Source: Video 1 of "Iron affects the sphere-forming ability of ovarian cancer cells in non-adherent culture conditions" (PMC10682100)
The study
The authors grow two human ovarian cancer cell lines, HEY and PEO1, as spheroids in non-adherent culture, with or without extra iron (100 µM Fe3+, given as ferlixit), and examine iron handling, survival and behaviour of the spheroids.

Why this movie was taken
It belongs to the Matrigel invasion assay. Spheroids were placed in round-bottom ultra-low attachment wells, covered with Matrigel and then culture medium, and imaged on a Leica THUNDER DMi8. The text assigns Movies 1-2 to HEY spheroids; by order this is most likely the one without added iron, but the file has no descriptive caption, so the treatment is not certain. Single panel, grey transmitted-light image, no fluorescent marker. 126 frames; no scale bar. The printed clock (bottom right) starts at 00:00:00.000 and reads 15:00:04.605 in the last frame. The assay was followed for up to 72 h, so the clock may restart after 24 h; true duration and frame interval are unsure.

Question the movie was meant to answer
Does the area occupied by the spheroid and its cells in Matrigel change over time, and if so, how?

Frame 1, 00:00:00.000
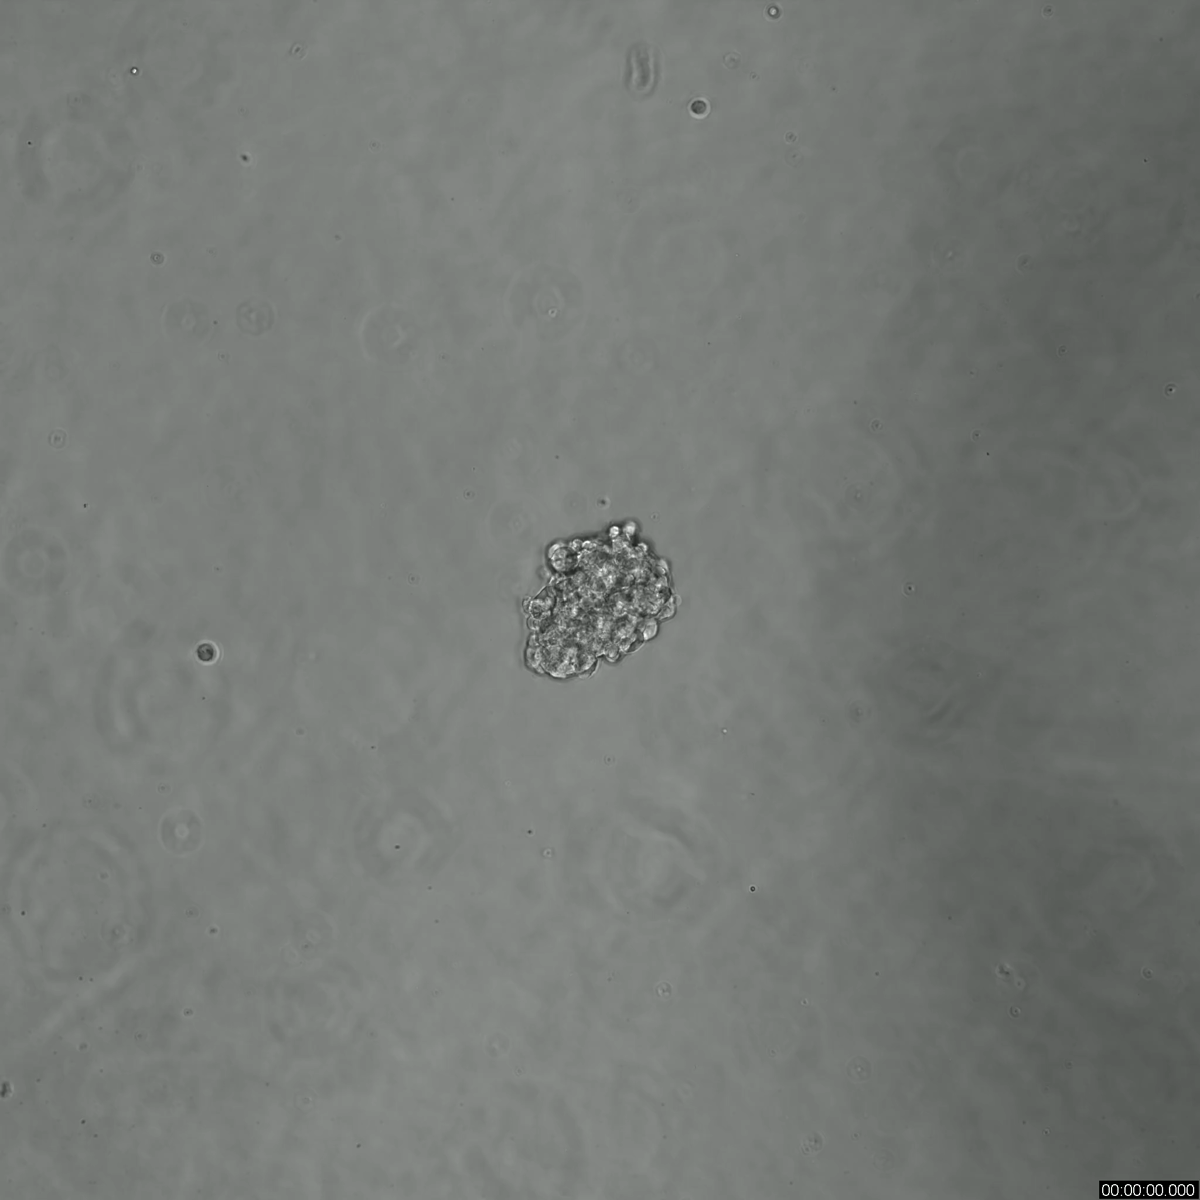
The system is a small cluster of HEY ovarian cancer cells, grown without a surface to stick to and now embedded in Matrigel, a basement-membrane gel rich in laminin and collagen IV. In such clusters, cell-cell adhesion and cortical tension normally hold the cells together. The gel offers ligands for integrins, and in other invasive cancer cells, integrin engagement lets actin-driven protrusions grip the matrix while actomyosin pulls the body forward, often helped by proteases that loosen the mesh. Ovarian cancers shed similar aggregates into the peritoneal fluid, which must later attach and invade, so the assay asks whether the cells stay together or spread out, and ultimately whether iron changes that. This is probably the culture without added iron.

At the start the cells have not invaded. They form one cohesive, irregular aggregate, more like a bunch of grapes than a smooth sphere, so compaction seems incomplete. The peripheral cells remain rounded, bulging individually from the margin, and none sends a visible protrusion into the surrounding gel. A few small, bright spheres at one edge could be loosely attached cells, blebs or dying cells; transmitted light cannot separate these, nor reveal viability in the densely overlapping interior. This compact outline is the baseline for any later spreading.

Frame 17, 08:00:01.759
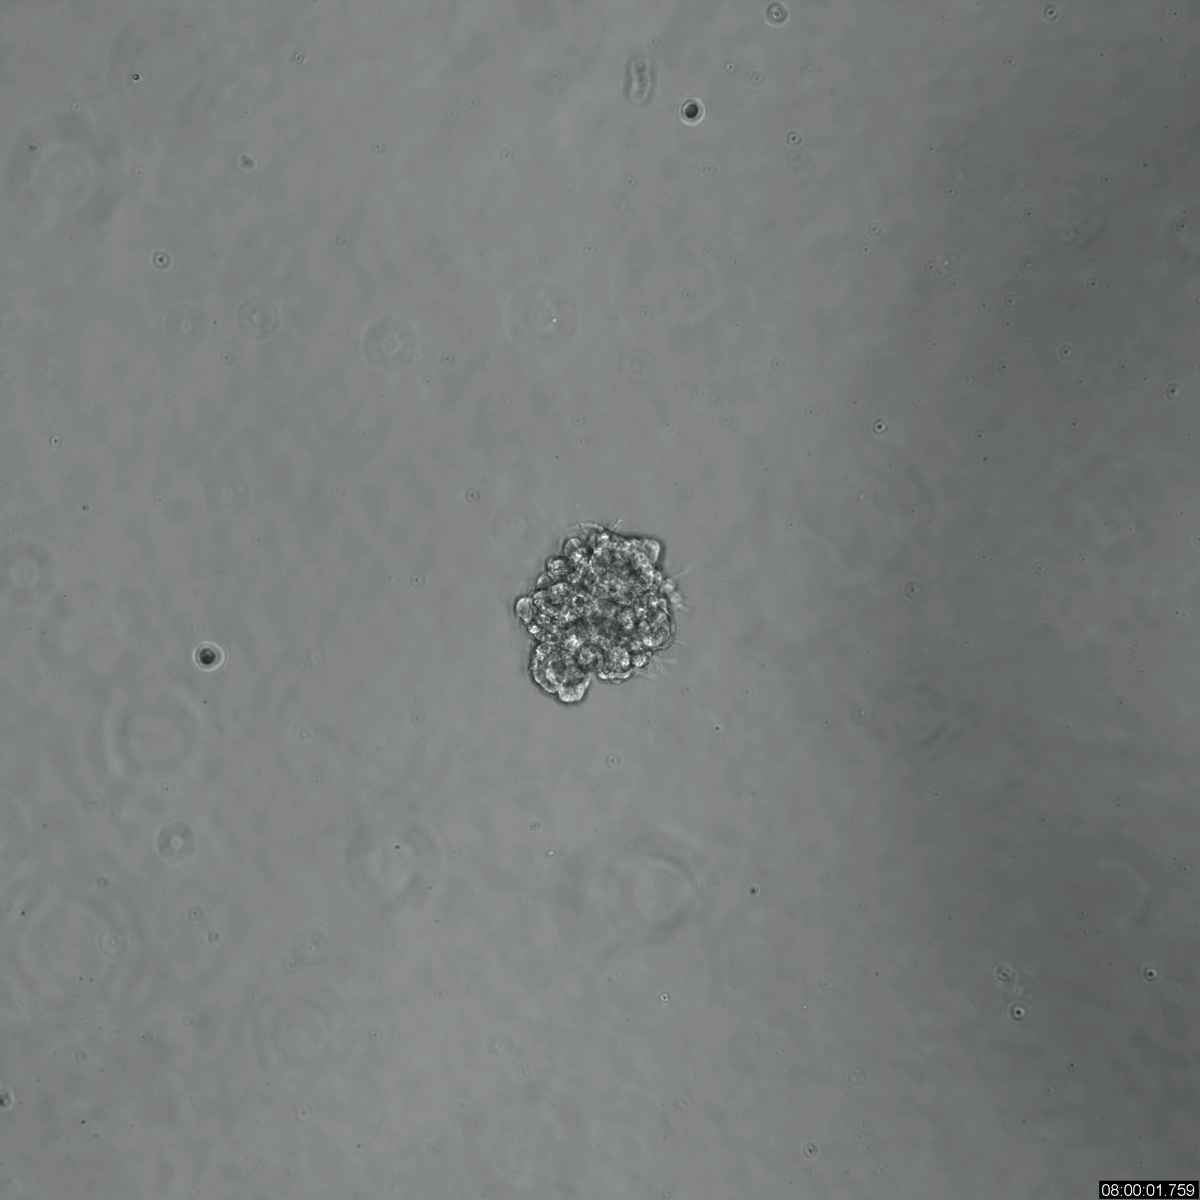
The peripheral HEY cells have begun to engage the gel. Fine, hair-like protrusions, no longer than about a cell width, now fan out from parts of the margin, clearest only late in the interval, while other edges stay smooth and rounded. They are probably actin-rich, filopodium-like extensions probing Matrigel through integrins; thin retraction fibres or gel strands pulled taut by the cells could look similar, and transmitted light cannot separate these.

Before this, the cells mostly rearranged within the cluster. The outline changed gradually from the first hours, and a group of cells at one end now bulges as a lobe set off by a cleft, so adhesions are loose enough for neighbours to shift. The occupied area has grown only modestly; rearrangement, flattening or division could contribute. No cell body has visibly left the aggregate, so this looks like preparation for invasion rather than dispersal. The small spheres at the edge are no longer distinct, their fate unclear.

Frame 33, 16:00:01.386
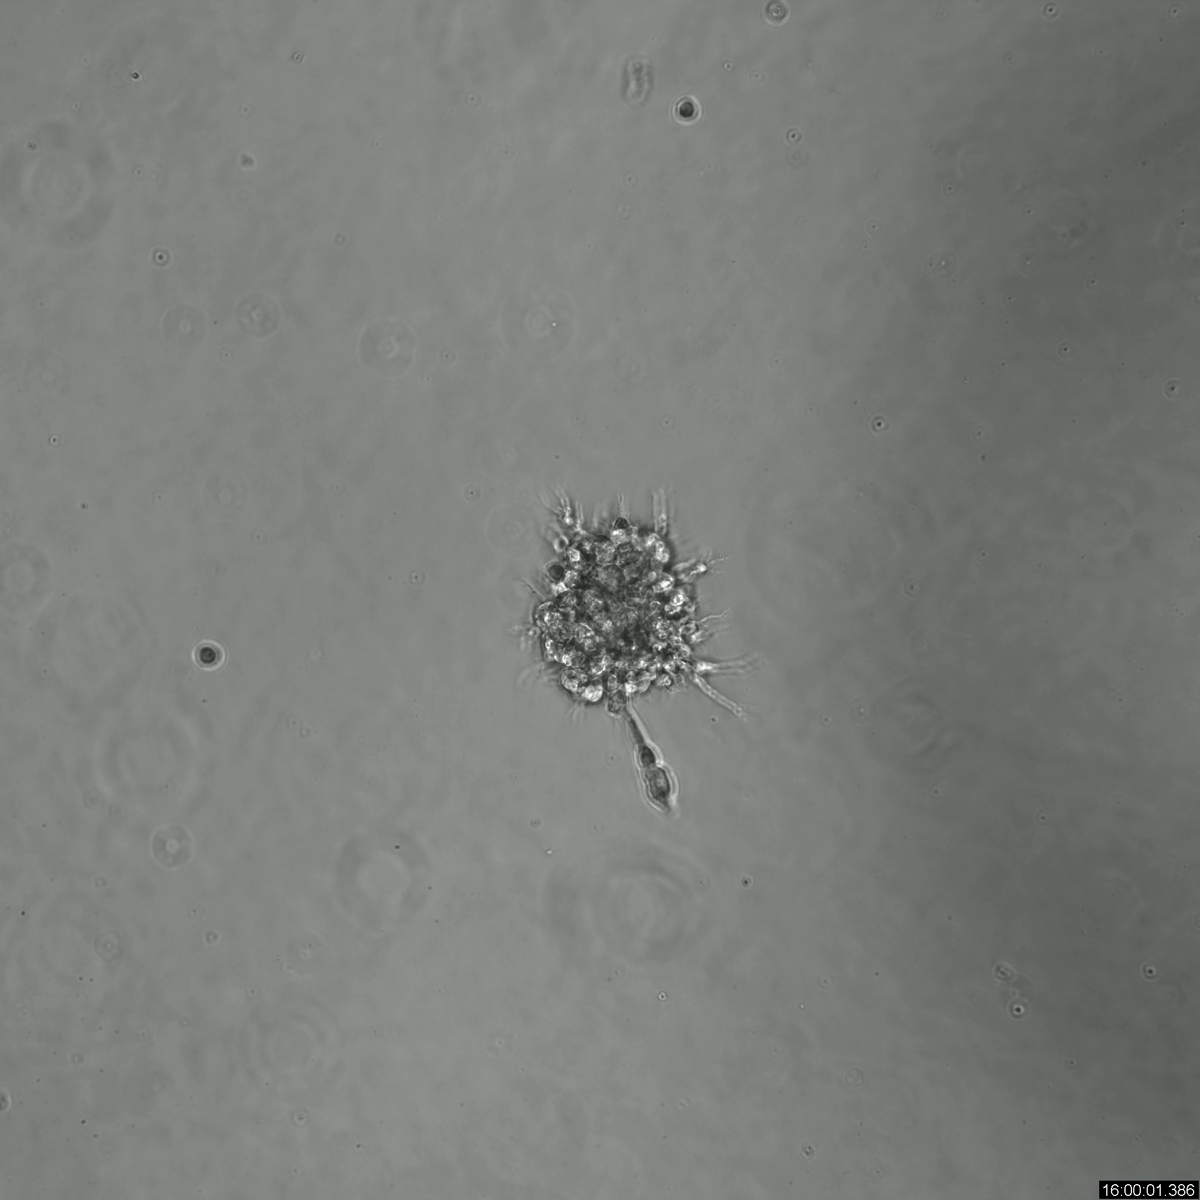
The HEY spheroid has moved from probing the gel to invading it. From about 10:30, a strand emerges beside the former cleft, lengthens fastest up to about 12:00, then advances more slowly to well over half a spheroid diameter. Its thick distal part now carries two swellings, probably two cells in file, with a tapered front and a thin stalk still joined to the aggregate. A follower using the leader's track, a division, or one cell squeezed by the mesh could each explain the pair. Integrin traction and actomyosin contraction, perhaps with matrix proteolysis, probably drive the advance.

Elsewhere, many marginal cells extend thicker projections, some ending in fine, splayed tips, which favours active protrusion over retraction fibres. The lobe merged back into a rounder body early on, so cohesion persists while invasion begins. The main body's diameter has grown by about a seventh, a little more than in the first 8 h, but the new reach comes mainly from these extensions, and no cell has visibly detached.

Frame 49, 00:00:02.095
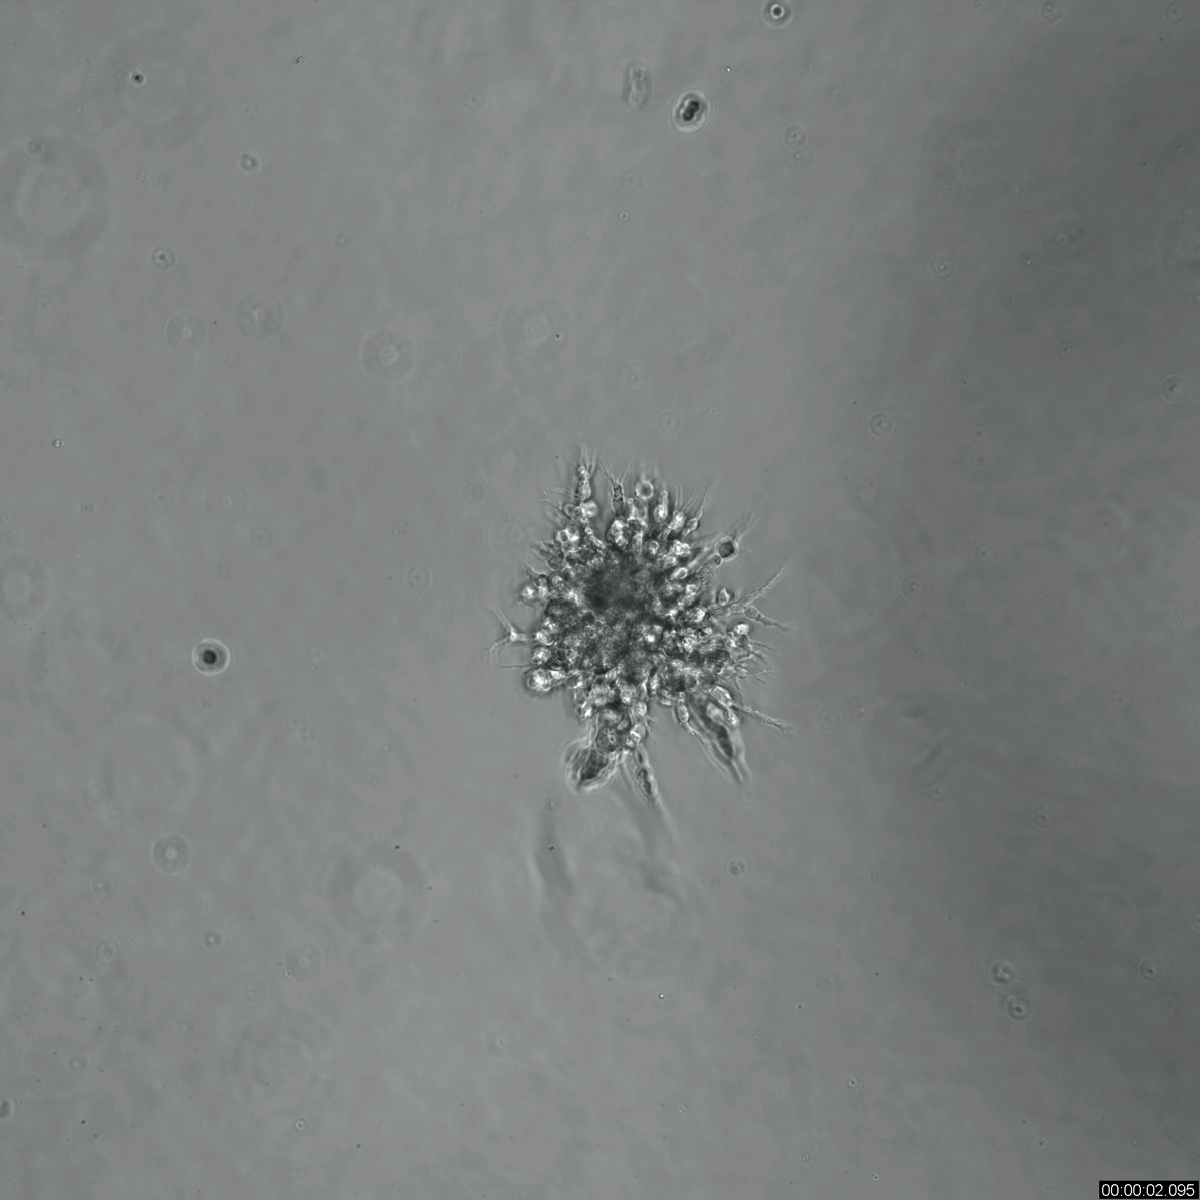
The HEY spheroid has shifted from one leading strand to invasion around most of its margin; the clock has rolled over, so this is 24 h. The first strand's tip advances a little until about 17:30 and rounds up by 18:30. The strand then shortens and thickens into a broad, multicellular outgrowth, so its front stalls while its base fills. Follower cells probably moved into the leader's track, though contraction or division could contribute. A second outgrowth appears on the neighbouring flank by about 21:30 and thickens, and a new thin strand emerges beside the first.

Marginal cells now stand apart in radial spikes around a darker core, so the body itself has widened, mostly after 20:00. This suggests weaker cell-cell cohesion and stronger matrix traction, but the cells still seem connected and none has clearly escaped. A lone cell in the gel, round until late, is now two-lobed, probably dividing.

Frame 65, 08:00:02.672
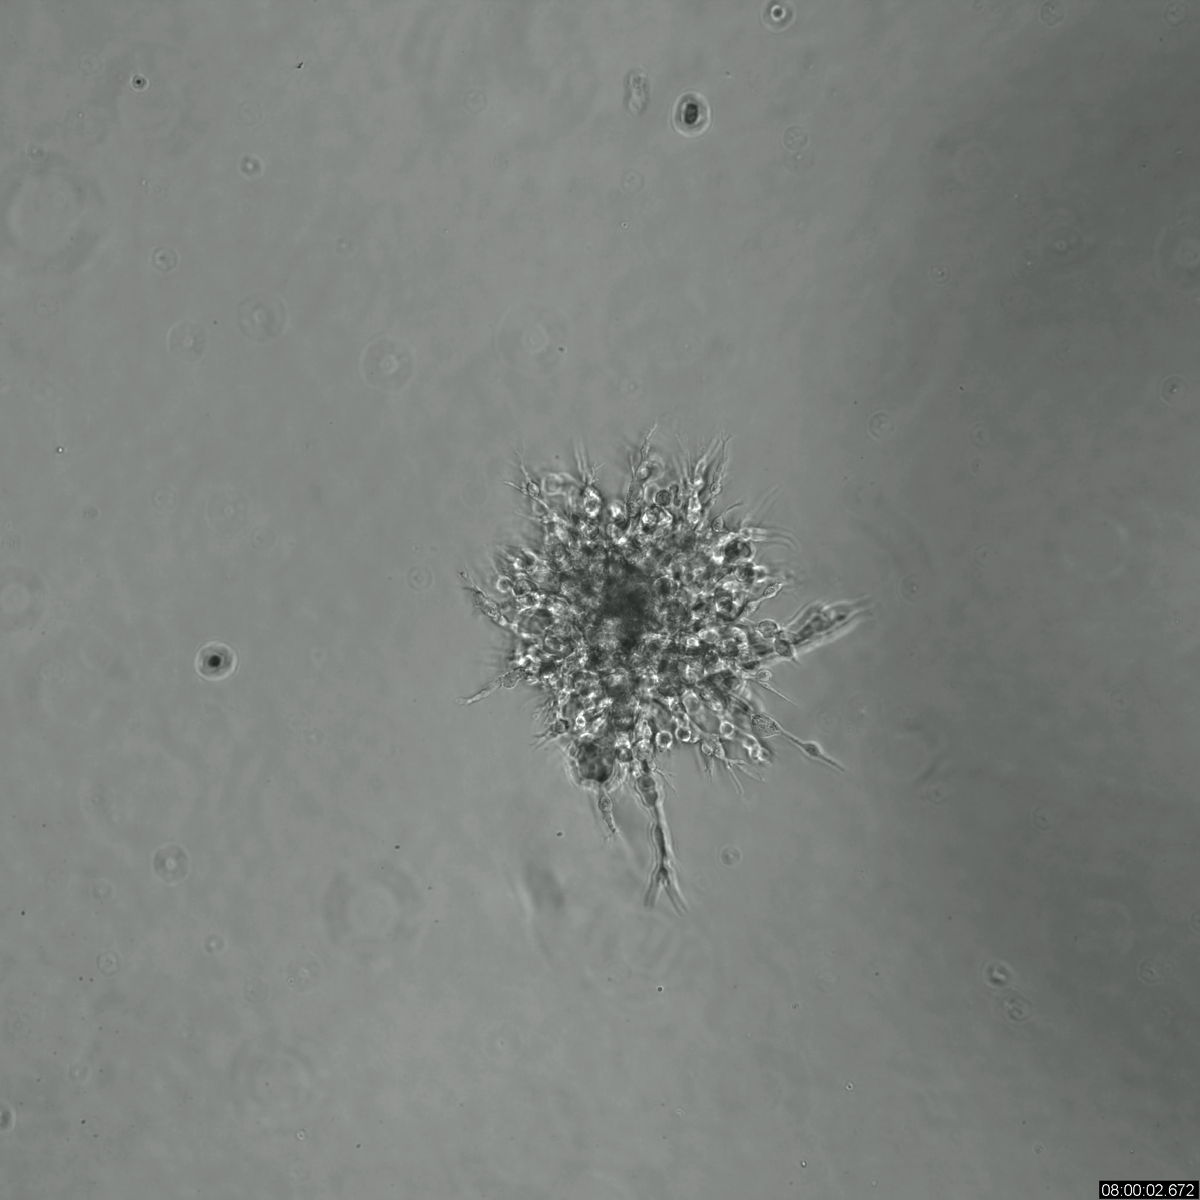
The HEY spheroid invades by trial and retreat: strands extend, stall and withdraw while others take over. The broad outgrowth first pushed out again until about 28 h, then shortened to a rounded bulge by 30:30. Its earlier stall was therefore temporary, and it probably lost adhesion at the front while actomyosin tension pulled it back. The second outgrowth also subsided early. Meanwhile, the thin strand beside the first lengthened steadily to about 30:30 with a swelling, probably a cell body, moving outward along it. Its tip is now forked, as if one leader is exploring two paths. A thick strand on another flank, evident by 28 h, advanced quickly until 30:30 and then slowed.

The body also widened gradually, and more cells stand apart around the dark core, consistent with loosening cohesion, though proliferation could contribute. The strands still appear rooted in the spheroid, and no escape is clear. The lone cell is no longer plainly two-lobed, leaving its division unconfirmed.

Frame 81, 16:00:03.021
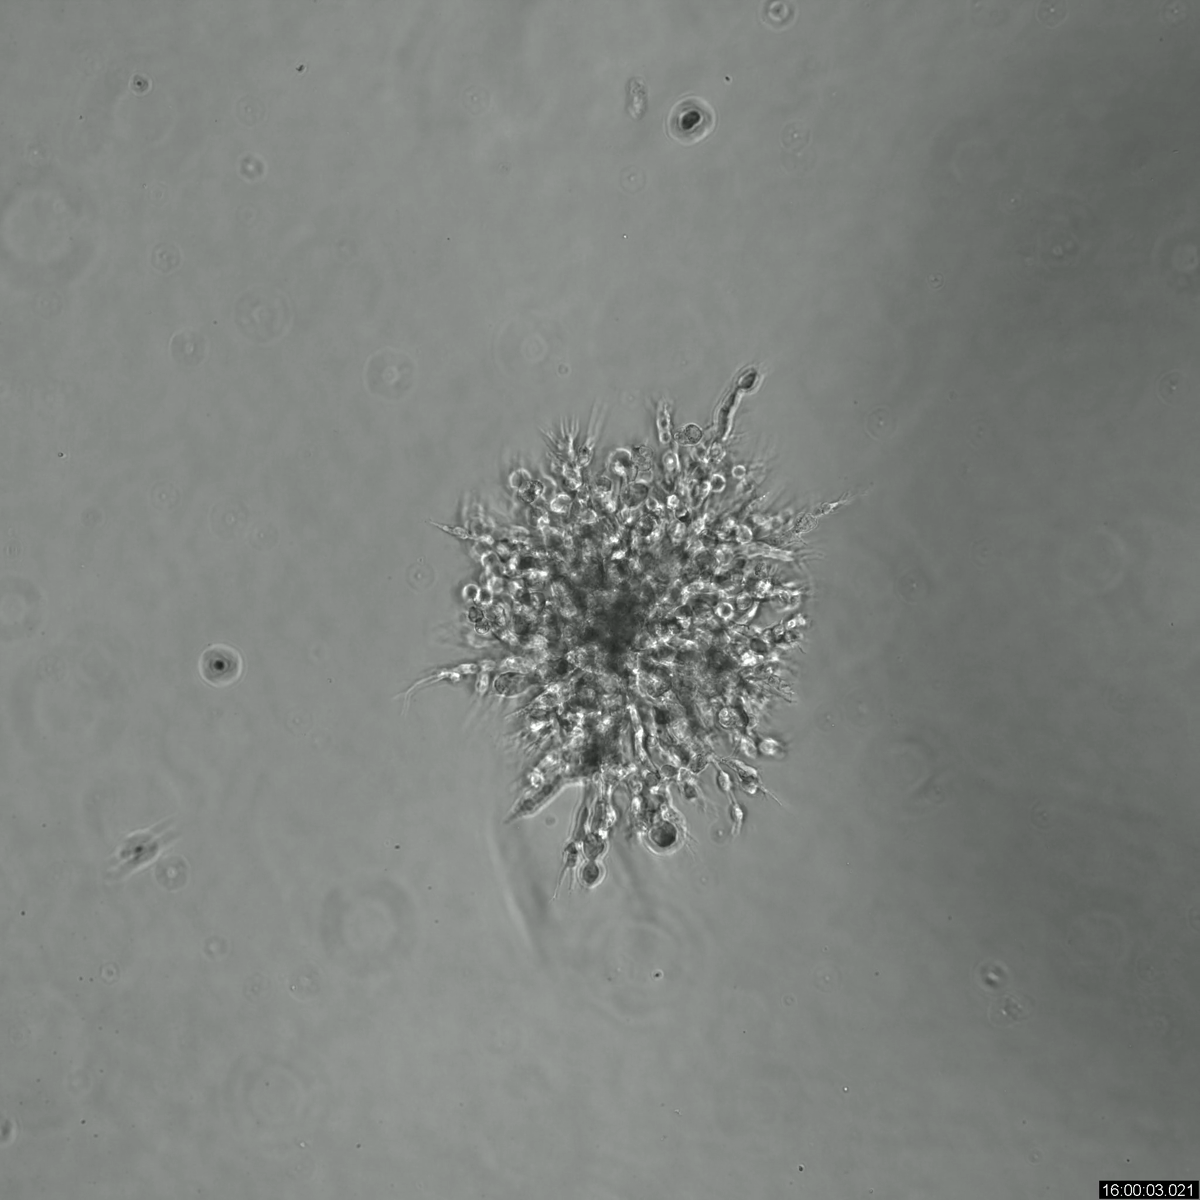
By 40 h, the HEY spheroid is spreading through its whole rim, while individual long strands prove temporary. The forked strand held its reach until about 33:30, then thickened and shortened, and its end is now a large round cell. A neighbouring strand lengthened until about 37:30 before its tip also rounded. Lost adhesion with actomyosin recoil, or rounding for division, could explain this; no daughter cells are visible there. The thick flank strand was pulled back into the body by 36 h. A new strand opposite the forked one grew fastest up to 36 h: its leader's cell body rode out on a thin stalk behind a forward process and sat at the tip by about 39 h.

The body has widened by roughly a fifth, probably through outward migration plus proliferation.

The first plausible single-cell escape also occurs. Out-of-focus processes poke from the rim at 32:30, an elongated cell lies just outside it at 33:00, and the cell then crawls away at a nearly steady pace, covering about a spheroid diameter by 40 h. It stays partly out of focus, so it probably left from above or below the focal plane, where its last contact cannot be seen. Two round lone cells barely moved, so gel drift cannot account for its path.

